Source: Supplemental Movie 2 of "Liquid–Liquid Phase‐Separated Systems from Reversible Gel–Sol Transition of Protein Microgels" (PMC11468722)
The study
The authors make uniform, elongated gelatin microgels ("microrods") in a microfluidic droplet maker, set them by cooling only (physical crosslinking, no enzyme), move them from oil into water, and test how they behave when warmed in a solution of poly(ethylene glycol) (PEG), a macromolecular crowding agent. There are no cells.

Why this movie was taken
It belongs to a set of time-lapse recordings of microrods during heating; this one follows several neighbouring microrods rather than a single one. Physically crosslinked microrods (made from 10% w/w gelatin) were mixed into PEG solution (final 5.4% w/w, PEG molecular weight 300,000) at room temperature, then filmed on a microscope in a homemade thermostatic chamber at 37 °C. Single greyscale transmitted-light view; no fluorescent marker is mentioned for this movie. The rounded-end rods in the first frame are the microrods; the surrounding medium is PEG solution. No clock or scale bar is visible, and the frame interval is not stated.

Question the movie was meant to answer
Do the shape and arrangement of neighbouring gelatin microrods change during warming in PEG solution, and if so how and when?

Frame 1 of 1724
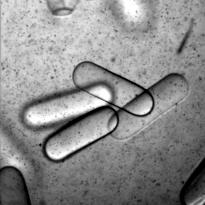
The microrods are still solid gels, each holding the elongated shape it was given in the droplet maker. Gelatin is denatured collagen; on cooling, stretches of its chains rewind into collagen-like triple helices, which tie the chains into an elastic network. With no enzyme-made covalent bonds, these helices are the only crosslinks, and in gelatin generally they melt at roughly 30–35 °C, so a chamber at 37 °C should eventually turn gel into liquid. In plain water the freed chains would disperse. Concentrated long-chain PEG is known to segregate from gelatin and draw water osmotically, so it could keep the gelatin condensed with an interfacial tension at its surface. The movie therefore tests whether elasticity or surface forces win: rods might persist, shrink, dissolve, round up, or join neighbours.

For now elasticity dominates: the rods have straight flanks and rounded ends, with no necking or bulging. Their continuous outlines show a refractive-index step, so gelatin and PEG solution remain distinct. Four rods form a loose central cluster, and where they overlap each contour runs unbroken through the other, while focus differs between rods. They are probably stacked at different depths, perhaps touching, but not fused. One frame cannot tell whether helix melting has begun.

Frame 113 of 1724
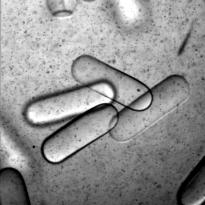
The microrods are still holding their elongated form, so enough triple-helix crosslinks probably remain to resist surface tension. None has visibly shortened into a rounder body, dissolved or merged with a neighbour. What changes, slowly and without a sudden step, is the packing. The upper rod drifts away from the lower ones, while the out-of-focus left rod sharpens and slides toward the lower rod until their edges overlap. Their contours still cross separately, so this is contact or stacking, not coalescence.

Settling, or slow convection in the warming PEG solution, could drive this; a focal shift as the chamber warms would also sharpen some rods while blurring the upper rod's far end. That upper rod's other end now looks slightly bevelled, its flank curving into the tip. This may be a first hint of the network softening, but tilting of a still-rigid rod could look the same. Melting is therefore not established, and the persistent boundaries show that gelatin is not simply dispersing.

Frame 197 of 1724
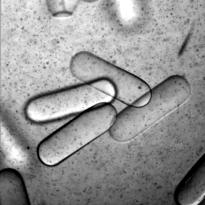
The microrods are still behaving as gels that shift position without flowing together, so enough triple-helix crosslinks probably survive to hold their shape. The upper rod's bevelled end has not become rounder, which gives no further support for reading it as early melting.

The packing keeps loosening at a slow, steady pace. The lower rod slides away from the right-hand rod until their overlapping tips sit nearly end to end, while the left and upper rods shift the opposite way. That tips can separate argues that they had been only stacked, not fused. A nearby speck travels with the lower rod while the rod beyond it barely moves, so local flow in the warming PEG solution is more likely than stage drift.

The left rod's flank appears to curve around the lower rod's shoulder. It could be a soft gel yielding at contact, but overlap at different depths could produce the same outline. The lower rod also looks marginally longer, which levelling of a tilted rod could explain as well as swelling.

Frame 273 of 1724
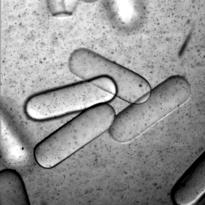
The microrods are still elastic gels that rearrange without coalescing: none rounds up, shrinks or dissolves, so enough helix crosslinks probably remain to outweigh surface tension.

The cluster keeps opening at a slow, even pace. The upper rod moves away from the right-hand rod, reducing their overlap, and the lower rod slides outward along its long axis, again accompanied by a nearby speck. The right-hand rod barely moves, which fits gentle flow or settling in the PEG solution better than stage drift.

The left rod gives the most useful clue. As it comes into sharper focus, its flank still bends around the lower rod's shoulder, and their outlines now nearly coincide along that stretch. This modestly strengthens the idea of compliant gels pressed together, though refraction through overlapping rods could mimic it. The boundary persists, so there is no evidence of fusion. The lower rod again looks slightly longer, which could be levelling or mild swelling.

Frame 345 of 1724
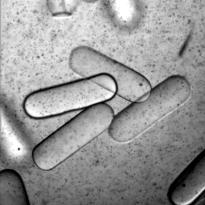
The microrods are still gels, their remaining helix network probably holding each long shape as the cluster slowly loosens. The left and upper rods drift one way and the lower rod the other, again with a nearby speck, while the right-hand rod stays almost in place, as expected for slow flow or settling in the PEG solution.

As the left and lower rods slide apart, their overlap shrinks and the left rod's curved flank straightens. A gel recoiling elastically once contact eases would do this; a fluid surface would be more likely to bridge the neighbours. But if the curve came from refraction through overlapping rods, it would also vanish, so my earlier reading of compliant gels pressed together stays unproven.

The upper rod's far end looks more squared than rounded, the opposite of what surface tension would produce in melted gelatin. No rod shortens, merges or dissolves.

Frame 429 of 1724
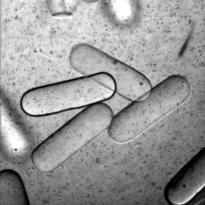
The microrods remain separate gels, and enough triple helices probably survive to hold their length against interfacial tension. None rounds up, visibly shrinks or joins a neighbour. The left rod slides slowly outward, leaving its edge only narrowly in contact with the lower rod's shoulder and slightly reducing its overlap with the upper rod, whose contour still passes beneath or above it unbroken.

The blurred rod beyond the left one and the rod at the lower right drift the same way, while the right-hand rod and the one at the lower left hardly move. This uneven motion fits flow past rods at different depths, some perhaps resting on the chamber floor, better than stage drift or attraction within the cluster.

The left rod's lower flank keeps a faint kink as contact lessens, so I overstated its straightening in the last note. A lasting bend in the gel is possible, but it is not evidence of elastic recoil or melting.

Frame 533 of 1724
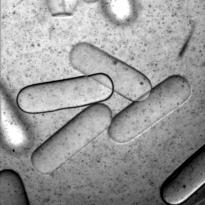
The microrods still behave as gels, and enough triple helices probably survive to keep them long and separate. None rounds up, shortens or fuses with a neighbour.

The left rod gradually slides outward and turns a few degrees, its free end swinging away from the lower rod while the end near the cluster hardly rises. It moves as one body, probably pivoting against the lower rod's shoulder as slow flow carries its free end. The blurred rod beyond it drifts the same way, while the right-hand rod again stays put.

The shallow kink in the left rod's lower flank travels with it and now lies clear of the lower rod's outline. Refraction through an overlapping neighbour is therefore less likely than I suggested earlier; the gel itself seems to carry the bend, either pressed in during contact and slow to relax or present from the start. Fluid gelatin under interfacial tension would tend to smooth it out.

The lower rod's outer end reaches slightly farther and fades, which could be tilt or mild swelling.

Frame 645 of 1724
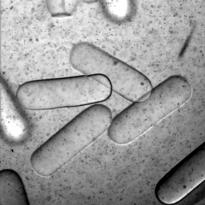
The microrods are still behaving as gels, with enough triple-helix network probably left to keep them long and separate. The left rod keeps pivoting slowly: its free end swings farther from the lower rod and comes up against the outline of the blurred rod beyond, while its inner end retreats only slightly across the upper rod. As it turns, its free end loses its crisp boundary but the inner end stays sharp. That one-sided fading suggests the rod is tipping out of focus, perhaps riding over or under its blurred neighbour, rather than gelatin dissolving; its slight apparent shortening also fits tilt.

The lower rod barely touches the left rod now, and no bridge of gelatin stretches between them, so contact left no visible fusion. Its outer end has sharpened without further lengthening, which favours levelling over the swelling I considered earlier. The left rod's faint flank kink persists, and no rod rounds up, so there is still no clear sign of melting.

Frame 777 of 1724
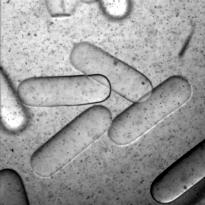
The microrods remain separate gels, with enough triple helices probably surviving to keep them long. The left rod keeps turning slowly as one body, although a narrow gap now separates it from the lower rod's shoulder. Contact there cannot be driving the turn, so I would drop that shoulder as its pivot. The blurred rod at its free end slides faster in the same direction, so drag from that neighbour, or the slow flow carrying both, probably turns it. The upper, lower and right-hand rods hardly move, perhaps because they rest on the floor or on each other.

The left rod's free end now looks more evenly rounded, its lower-flank kink is shallower, and the rod appears slightly shorter without clearly widening. Softening gelatin pulled by interfacial tension could begin this way, but tilt could produce the same outline. Its neighbours show no comparable rounding, so general melting remains unsupported. The opening gap, with no gelatin bridge, again argues against fusion.

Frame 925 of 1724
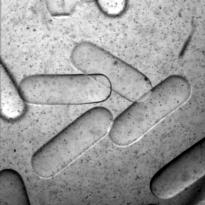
The microrods may be starting to soften, although their remaining helix network still keeps them long. The left rod's lower flank kink has almost smoothed out and the upper rod's squared far corner looks rounder, the first time two rods have shown this together. Interfacial tension would erase such sharp features first, well before it could shorten a whole rod. Body lengths barely change, so gelatin is not yet flowing freely.

The contacts have not opened. Where the upper rod's tip overlaps the right-hand rod, its contour grows fainter and turns from dark to bright, as does its flank inside the left rod, but both contours of each overlap can still be traced. A change in focus or a slight flattening of the contact could do this; a fused contact should lose its boundaries, so gelatin is probably not yet mixing between neighbours.

The blurred rod slides along the left rod's free end and sharpens, while the left rod turns only slightly. This continued shear past a neighbour fits slow flow, and shows that they have not bonded firmly.

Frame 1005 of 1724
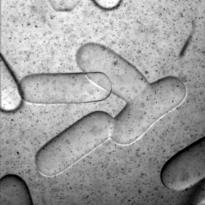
Gelatin is now flowing between neighbours: the upper and right-hand rods fuse. Early in this interval the upper rod's tip can still be traced across the right-hand rod; then that tip and the flank separating them fade and disappear, leaving one outline around both. Focus alone could hide an edge, but not pull the right-hand rod's opposite flank inward, as happens late in this interval.

Enough triple helices have probably melted for chains to mix across the contact, while PEG keeps the gelatin condensed and gives its surface tension. The upper rod's free end is drawn toward the junction, and the lower and right-hand rods shorten slightly, as expected if tension now outweighs elasticity. Over the same frames a rod outside the cluster, at the lower right, also blunts its end and begins to retract, so softening is not caused by fusion and probably follows the shared warming. Sharp notches at the junction suggest a still very viscous or partly gelled material.

The lower and right-hand rods now share a broader contact with only a faint boundary, perhaps about to merge. The left rod's crossing contours persist, so it remains separate, probably at another depth or behind a PEG film.

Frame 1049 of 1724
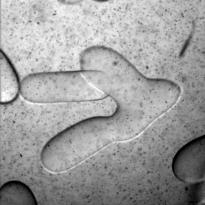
The molten gelatin is now flowing as one viscous liquid through three joined rods, and a fourth is beginning to merge. The faint boundary between the lower and right-hand rods disappears, leaving a continuous body. The sharp notches at both junctions then fill into smooth curves, the inner one becoming a rounded bay of PEG solution. Surface tension acts fastest where curvature is tightest, so gelatin fills corners before the long arms retract. The arms have begun to shorten: the free ends of the upper, lower and right-hand rods all draw inward. Together these changes make widespread melting of the helix network much more likely than softening alone.

The left rod's inner tip contour fades and is lost inside the upper rod, while its lower flank curves into that rod's edge. My last note called it separate; it is probably now fusing, perhaps after a thin PEG film ruptured, although the upper rod's flank still shows across part of the overlap. Its outer end still has a boundary against its other neighbour, so contact does not immediately cause fusion.

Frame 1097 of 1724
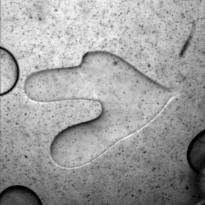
The gelatin of all four clustered rods now flows as one viscous liquid body. The upper rod's flank, the last contour crossing the left rod, fades steadily and is almost gone, which supports my reading that the left rod was fusing. Surface tension keeps filling tight corners: the outer junction of the left and upper rods softens, the bay shallows, and the left and lower arms shorten and thicken.

Rods outside the cluster also become rounder, and the lower-right one retracts markedly, so melting does not depend on fusion. The left rod's outer neighbour retracts into a round contour and a gap opens between them, showing that their long contact never fused, perhaps because a PEG film persisted.

The right-hand rod's outer end does the opposite, tapering to a blurred point that barely retreats while its flanks draw in. Surface tension alone should blunt it, so the tip is probably pinned to the chamber or to something out of focus.

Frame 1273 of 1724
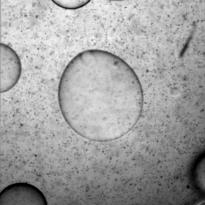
The four fused rods now relax into one nearly round liquid gelatin drop, so surface tension has overcome whatever elasticity remained. The arms retract into a shared body, the bay between them opens and flattens, and its concave flank becomes convex. Most of this reshaping comes early; the final oval, about 12% longer than wide, changes slowly, as expected for a viscous liquid whose driving force fades as curvature evens out. The loss of lobes leaves no sign of a load-bearing helix network, while the sharp boundary shows that PEG solution still keeps the gelatin condensed.

The right-hand rod's pointed tip first persists and draws out into a thin tail; near frame 1140 the tail detaches, the body blunts, and a small patch stays behind at the tip's old place. That residue strengthens the case for a real pin, probably gelatin stuck to the chamber surface. Where the left and upper rods met, a small peak stays almost in place and flattens last, leaving a faint arc inside the edge. That could be another weak pinning site, a trapped PEG pocket or incompletely melted gel.

Neighbouring gelatin bodies also have rounded contours but remain separate, and another drifts into view, so melting alone does not join bodies that are not in contact.

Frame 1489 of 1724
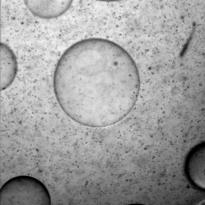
The merged gelatin drop finishes rounding, going slowly from a tilted oval about 12% longer than wide to a nearly circular outline, only about 4% longer than wide. Its projected area changes by only about 2% and its edge stays sharp, so PEG still keeps the liquid gelatin condensed and surface tension is mainly evening out curvature.

The small peak left where two rods had met flattens as the drop slides past it. Behind it, the faint arc I noted becomes a closed patch that keeps widening, to roughly a third of the drop's width, with a faint but traceable rim. It stays near the former peak instead of travelling with the drop. A lump of unmelted gel should shrink, so that reading weakens. The patch is probably gelatin wetting the chamber surface at the old pinning site as a PEG film drains, since phase-separated drops with very low interfacial tension readily wet glass [PMC10586374]; a flattening PEG pocket could look similar. The dark speck under the drop's outline also stays fixed, so it probably lies on the chamber surface rather than in the gelatin.

Neighbouring drops drift in different directions without touching, so no further fusion occurs.

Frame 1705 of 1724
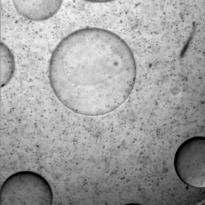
The liquid gelatin drop keeps its relaxed, nearly circular outline, so capillary rounding is essentially complete in this view. Its apparent size barely changes, giving no sign that PEG is still drawing out much water or that gelatin is dispersing.

The slow activity is now beneath or above the drop. The rounded front of the internal patch advances steadily inward and sideways, sweeping past the fixed dark speck, until the patch spans more than half the drop's width. That favours gelatin wetting the chamber surface as a PEG film retreats, though a trapped PEG layer that spreads as it thins remains possible. The drop meanwhile drifts so that the patch lies nearer its centre, as adhesion might cause, but its neighbours drift too, so flow could also carry it.

Small tags appear on the drop's leading edge, probably surface debris it meets. Neighbouring drops stay rounded and separate; the one beyond the leading edge comes nearer without touching, so no new fusion occurs.

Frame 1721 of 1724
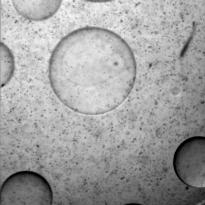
The liquid gelatin drop has essentially finished reshaping: its near-circular outline and apparent size stay the same over this short interval, so surface tension has little curvature left to even out and PEG still keeps the gelatin condensed. The drop only drifts slightly farther in its earlier direction, while the dark speck under its outline stays fixed.

The internal patch's lower front barely advances, though its faint edge can be traced a little farther to one side. The front does not travel with the drop, which fits a contact line on the chamber surface, probably gelatin wetting it as a PEG film drains; a thinning trapped PEG layer is still not excluded.

The rounded drop beyond the leading edge and the others nearby remain separate, and one on the far side shifts slightly toward the merged drop without touching it. Being liquid is thus not enough for coalescence here: drops must also meet and probably drain the PEG between them.

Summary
The gelatin microrods begin as elastic gels, probably held together only by collagen-like triple helices, and end as liquid drops kept apart from the PEG solution by phase separation. There is no clock, so times are frame numbers. From 1 to about 777 the rods stay long and separate while slow flow or settling rearranges them. Even where their outlines overlap they do not fuse. Around 925, blunting corners give a first, weak hint of softening, while overlapping contours can still be traced. Between about 960 and 1005 the upper and right-hand rods fuse, by 1049 the lower rod has joined, and by 1097 the left rod has too. A rod outside the cluster starts to blunt and retract during the first fusion, so melting does not depend on fusion. Once the helix network is too weak to oppose it, interfacial tension fills notches first and then pulls in the arms. The joined body is a near-round oval by 1273, is close to circular by 1489 and changes little through 1721. Its sharp boundary persists, so the gelatin never disperses visibly.

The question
Yes, both change. Arrangement changes from the start, by slow drift and turning of intact rods (frames 1, 345 and 777). Shape changes late and comparatively fast: four clustered rods fuse between about 960 and 1097, then relax into one drop by 1273–1489, while unjoined neighbours round up separately. A companion recording (Supplemental Movie 1) likewise shows a lone rod holding its length for hundreds of frames and then rounding up within about 150. The movie answers clearly what happens and in what order. It answers only partly when and how: without a clock or temperature readout, I cannot say at what minute or temperature melting occurred. Helix melting and PEG-maintained interfacial tension are inferred from the behaviour and from other work (gelatin solutions phase-separate when long-chain PEG is added [PMC6209272]); there is no PEG-free control here.

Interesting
1. The left rod fused with the upper rod but not with its outer neighbour, despite a long apparent contact. A PEG film may have delayed coalescence, or the two lay at different depths. Moderate confidence; confocal imaging with labelled gelatin and PEG would separate these.

2. Gelatin seems to stick to the chamber. The right-hand rod's pointed tip drew out a tail that detached near 1140 and left a small patch in place to the end. A second patch, under or over the merged drop, grew continuously from an old peak (about 1190–1721) and did not travel with the drop; gelatin may be wetting the chamber there as PEG drains. Moderate confidence for the tip, low to moderate for the second patch; interference-reflection imaging on adhesive versus passivated glass would test this.

3. The final drop is about 12% wider than a sphere holding four rods' volume, estimated from rod outlines, whereas nearby drops are within roughly 1–7% of the sphere expected from one rod. Water uptake should enlarge all drops alike, so flattening of the larger drop by gravity or wetting is the likelier main cause. Moderate confidence, because I assume each neighbour came from one rod and edges are blurred; side-view imaging or confocal volumes before and after melting would decide.

